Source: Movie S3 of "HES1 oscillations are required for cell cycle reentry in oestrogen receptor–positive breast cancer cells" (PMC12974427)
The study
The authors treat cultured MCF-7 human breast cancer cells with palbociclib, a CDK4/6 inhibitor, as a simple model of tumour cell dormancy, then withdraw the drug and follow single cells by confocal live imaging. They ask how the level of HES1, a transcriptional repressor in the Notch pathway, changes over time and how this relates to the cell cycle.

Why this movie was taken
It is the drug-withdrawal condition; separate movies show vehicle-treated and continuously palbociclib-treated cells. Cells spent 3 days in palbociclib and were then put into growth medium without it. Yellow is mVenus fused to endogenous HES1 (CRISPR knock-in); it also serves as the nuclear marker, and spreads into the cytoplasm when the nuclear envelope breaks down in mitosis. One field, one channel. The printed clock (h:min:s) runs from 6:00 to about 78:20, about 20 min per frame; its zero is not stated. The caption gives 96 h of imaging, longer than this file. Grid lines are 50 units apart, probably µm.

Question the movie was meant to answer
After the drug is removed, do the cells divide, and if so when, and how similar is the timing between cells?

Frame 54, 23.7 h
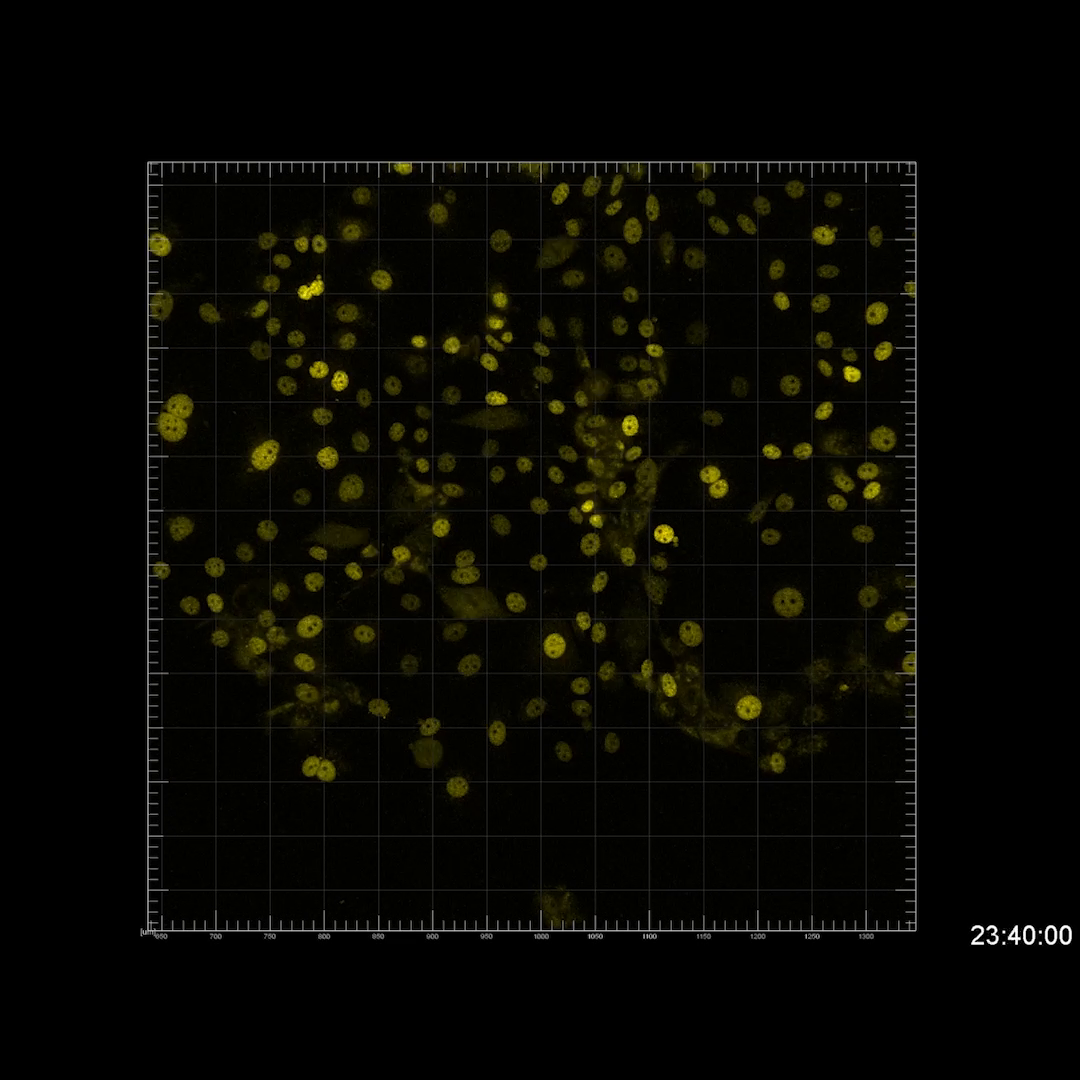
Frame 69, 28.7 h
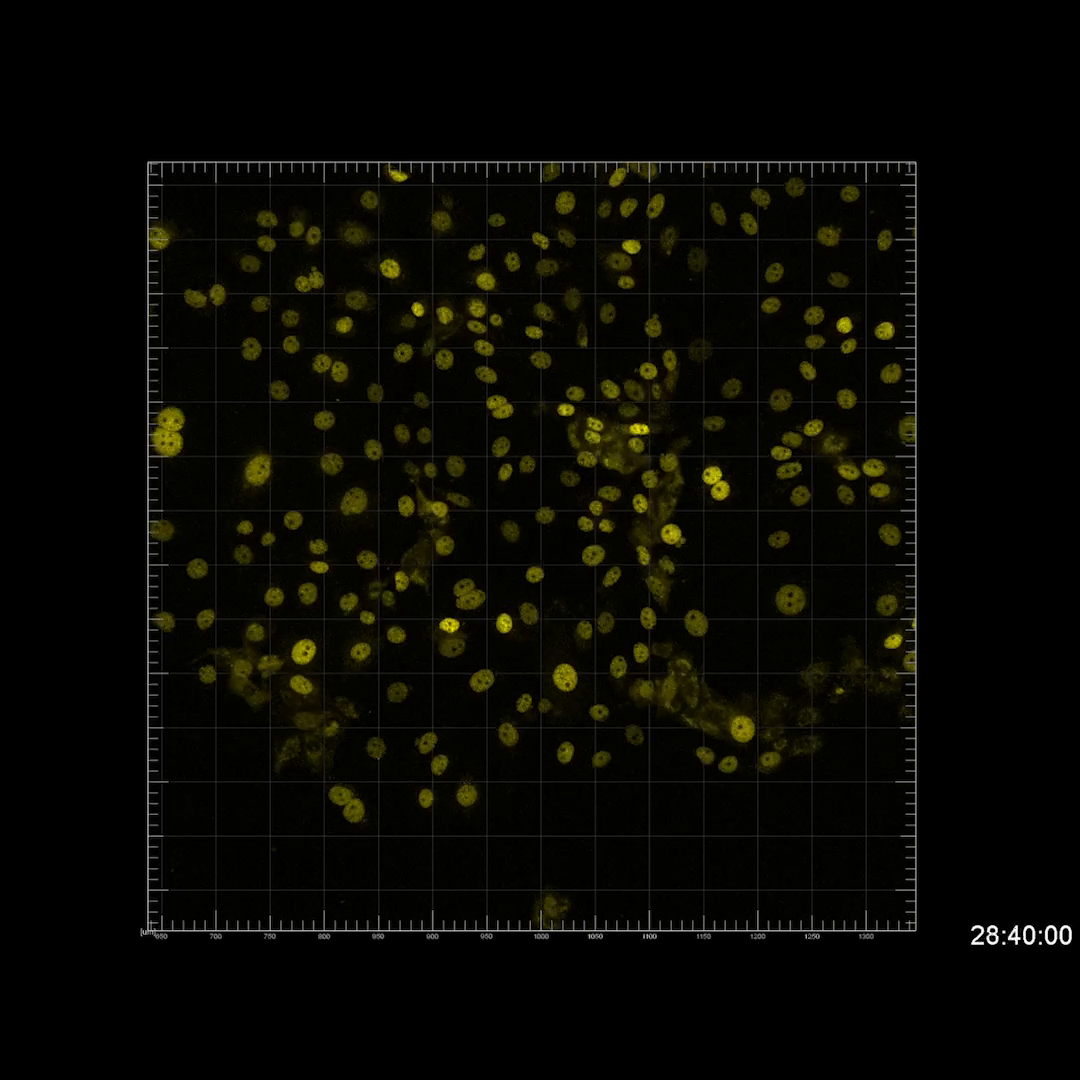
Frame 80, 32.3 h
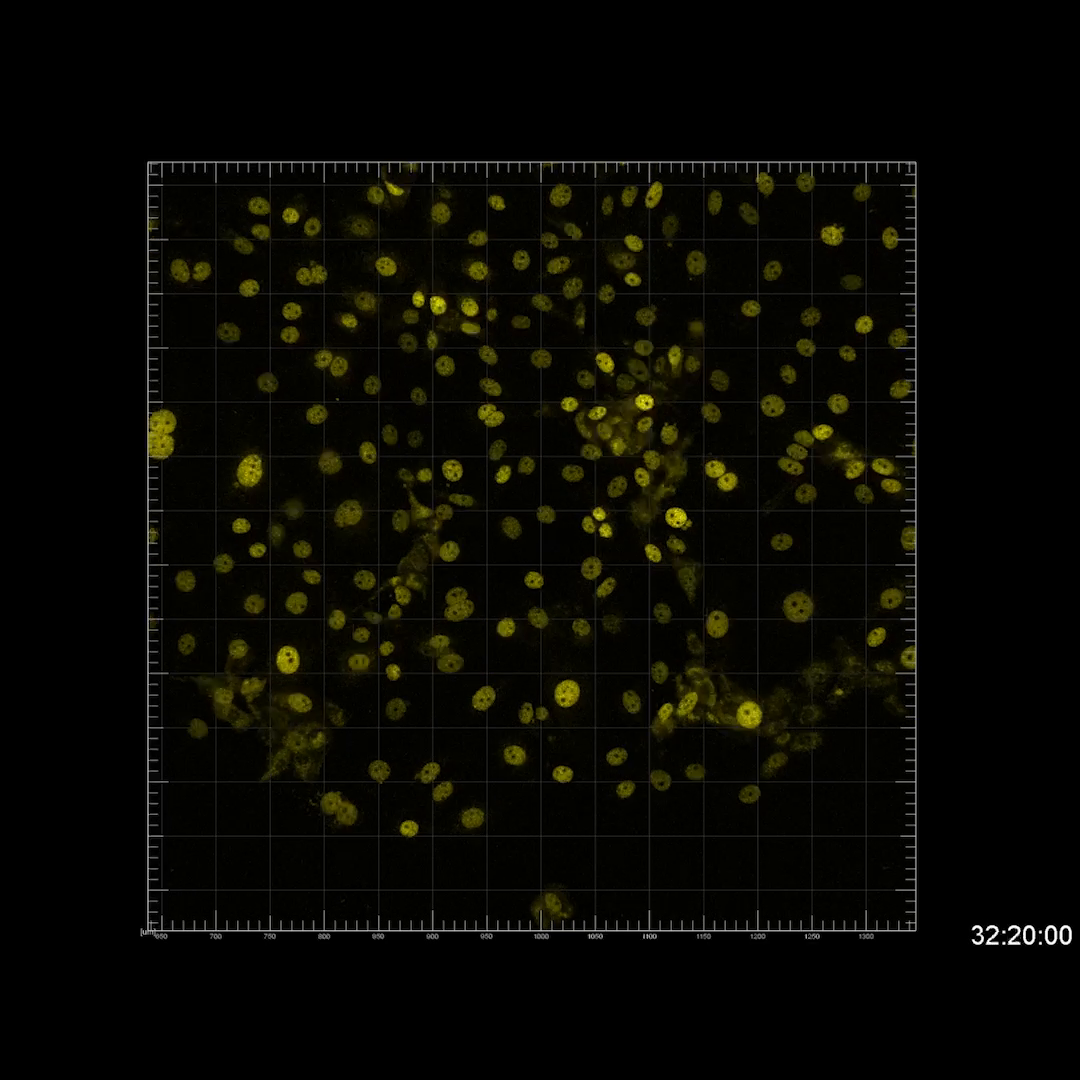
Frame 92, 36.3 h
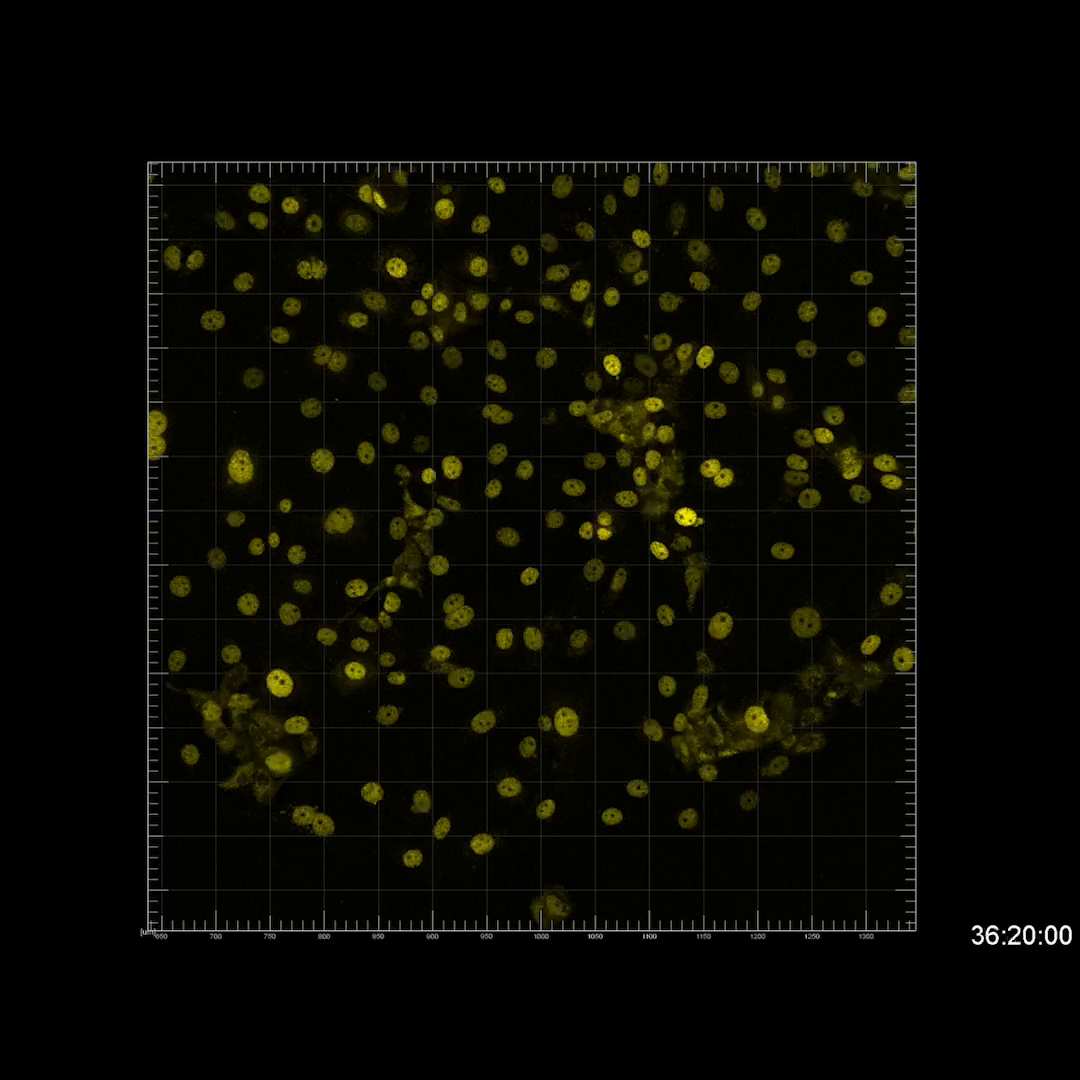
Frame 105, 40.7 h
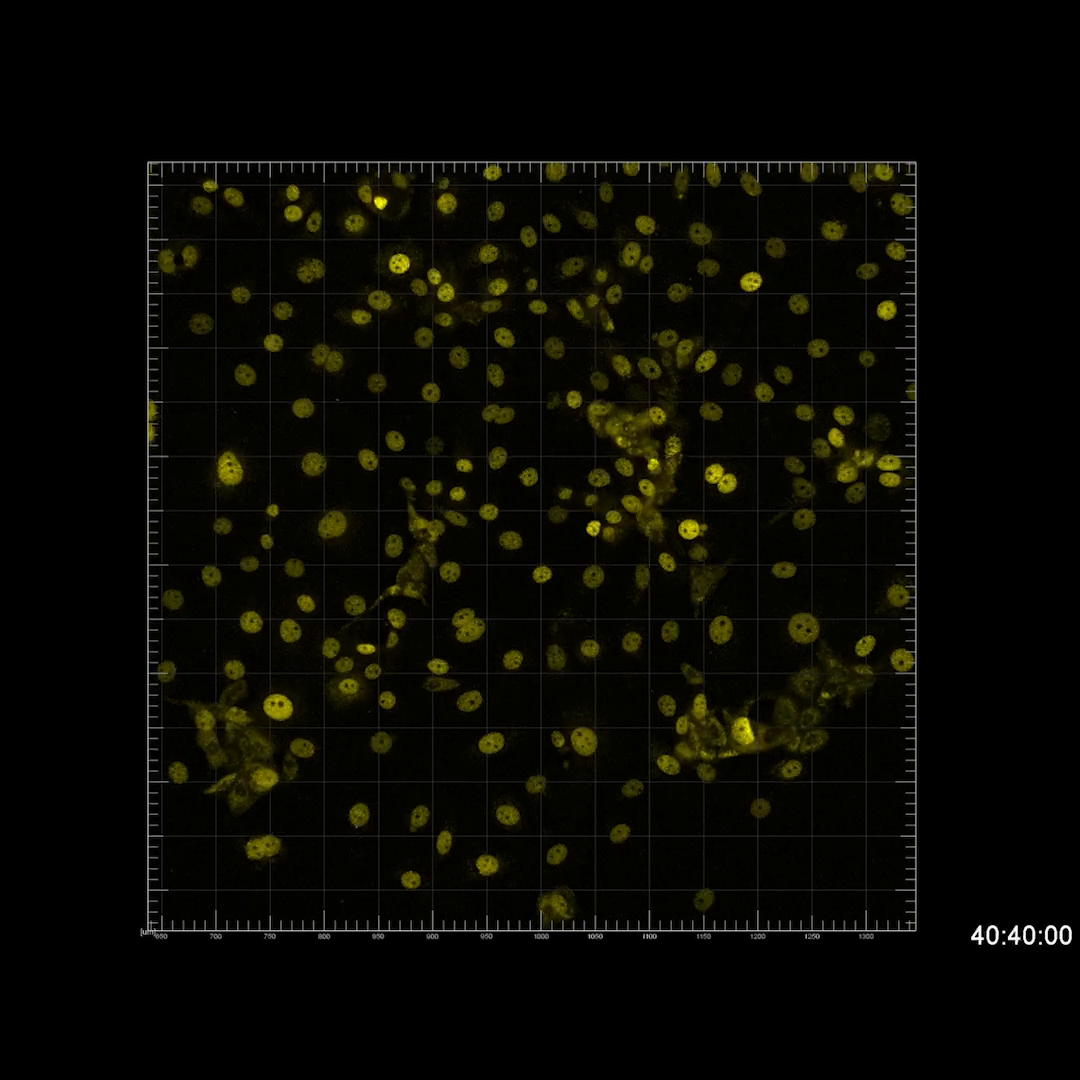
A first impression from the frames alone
Nuclear HES1 overshoots about two hours after mitosis, a delayed pulse rather than simple re-import. Seen: after HES1 spreads through the cytoplasm, small daughter nuclei form at modest brightness, then brighten together and fade within a few hours. In my earlier measurements of 109 daughters, the median peak came 2.3 h after nuclei re-formed, and total nuclear signal overshot too. Established: HES1 is short-lived and represses its own gene. Inference: exit from mitosis restarts HES1 production before repressor has built up, so each division resets the phase of the HES1 rhythm. In early G1 a pulse could transiently repress CDK inhibitors such as p21 and favour another cycle. Slower degradation, or nuclear flattening as cells respread, could also contribute.

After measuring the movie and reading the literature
HES1 peaks briefly two hours after division
In one movie of drug-released breast cancer cells, 45 of 54 tracked daughter nuclei showed a HES1 peak about two and a half hours after division that settled by about six hours; the paper's own graphs already show such an early peak, and its cause is untested.

What cannot be tested comes first. These movies carry no constitutive marker, no nuclear height and no readout of HES1 transcription or degradation, so the cause of the pulse stays open.

What is seen is clear in the released-cell movie. When a cell divides, HES1 spreads through it. The two new nuclei start dim, brighten for two to three hours, then fade. In my tracking, 45 of 54 daughters (28 divisions) peak above 1.25 times their later level; the median is 1.59 at 2.5 h, against 1.10 in control windows. The observation is confirmed for this movie.

Is it more than re-import? Probably, in these cells. In 21 of 28 divisions the two daughters together exceed 1.3 times the mother's nuclear signal by a volume proxy, median 1.58, and her perinuclear signal was only 7% of nuclear. Nuclei grow as they brighten and keep nearly constant area as they fade. But the proxy also stays above the mother's value later (1.22 at 8 h, 1.66 at 15 h), so part of the excess is bias or growth. In vehicle cells the same sum is 1.09, with 17 of 53 above 1.3, which re-import could nearly explain. I therefore limit the claim of new accumulation to released cells, at about 60%.

The pulse does not repeat clearly elsewhere. In vehicle cells it is weak (1.17 against 1.09). The only palbociclib division detected rises at 2 h, dips, then rises again. With Tet-driven HES1, about half of six daughters rise, none falls within the movie, and a nucleus with no visible division nearby also rises.

The proposed cause, escape of HES1's promoter from self-repression, is plausible but untested. New synthesis, slower degradation and a contribution from nuclear shape remain; the paper's constitutive control is not averaged by mitosis, and one or two of its three examples look high early. Phase resetting is also untested. The p21 idea does not fit: p21 keeps rising through and after the early HES1 peak and falls around the dip.

The paper already plots the pulse. Fig 3D has a peak near 10% of the cycle, Fig 3H-I a HES1-promoter reporter peaking near 3 h after mitosis, and the text says HES1 is high at the start of the cycle. Beyond it, PMC5626720 reports transcription spikes at mitotic exit for other genes. The earlier paper on this cell line was unavailable, and Figs 1, 4, 6 and several supplements were not viewed. What may be new is only the size after release, from single fields. The effect is real but largely in the source.

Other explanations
1) Re-import alone (about 15% in S3, quite possible in S1). For: perinuclear signal empties over the same 1-2 h; S1 sum 1.09; 7 of 28 S3 divisions. Against: S3 median 1.58; import cannot explain the later fall. 2) Geometry: small tall nuclei look bright in a projection and dim as they flatten (about 15% as main cause, probably a contribution). For: nuclear height unknown; no constitutive marker; one or two of three UBC-mVenus-NLS example traces look high early. Against: nuclei are dimmest when smallest (0-1 h); area is nearly flat, 0.66-0.71 of mother from 2 to 8 h, while intensity falls by a quarter. 3) Slower degradation in early G1: cannot be separated from new synthesis; it is inside the 60%. 4) Fresh-serum induction (HES1 is serum-induced): against, the peak follows each division and is present in the 12 tracked divisions after frame 120. 5) Tracking or selection artefact: examples and a 10-division montage agree by eye, but selection may favour bright nuclei, and S1 is crowded so false divisions may dilute its effect.

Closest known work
Nearest is PMC12974427 (source, opened): same reporter, early-cycle peak plotted and read as part of a ~24 h oscillation. Left as possibly new: the hour-scale size and timing in released cells, and its weakness in vehicle cells, from one field each. PMC5626720 (opened, passages): TFRC and POLR2A transcription spikes at mitotic exit in three human lines; same kind of event, but nascent RNA, other genes, and ending before cytokinesis completes. PMC2600614 (opened, passages): genes such as fos, egr1 and atf3 vary in the first 2 h of HeLa G1; RNA, HES1 not mentioned in the passages returned. PMC9827546 (not opened, abstract only): post-mitotic reactivation passes through a transient hyperactive state. The group's PNAS 2021 paper on the same line (Sabherwal et al., cited by the source) was not available under the id tried, so a fuller earlier description is possible and unchecked.

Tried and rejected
Local density as the reason S1 is weaker: no significant relation (rho -0.19, p=0.19 in S1; 0.13, p=0.51 in S3). Mother size: only a trend (rho 0.37, p=0.06 in S3; 0.27, p=0.06 in S1). First wave only: rejected, 12 divisions after frame 120 also peak, with peak/late higher (1.70 vs 1.43) (all). Timing similarity of sisters is weaker than size similarity (rho 0.39, p=0.046 in S3; 0.22, p=0.19 in S1). First batch segmentation gave no output, rerun per movie. Whole-cell HES1 in mitosis not measured, unreliable in maximum projections. S4 tracks are spoiled by spot markers and clipping, used only by eye.

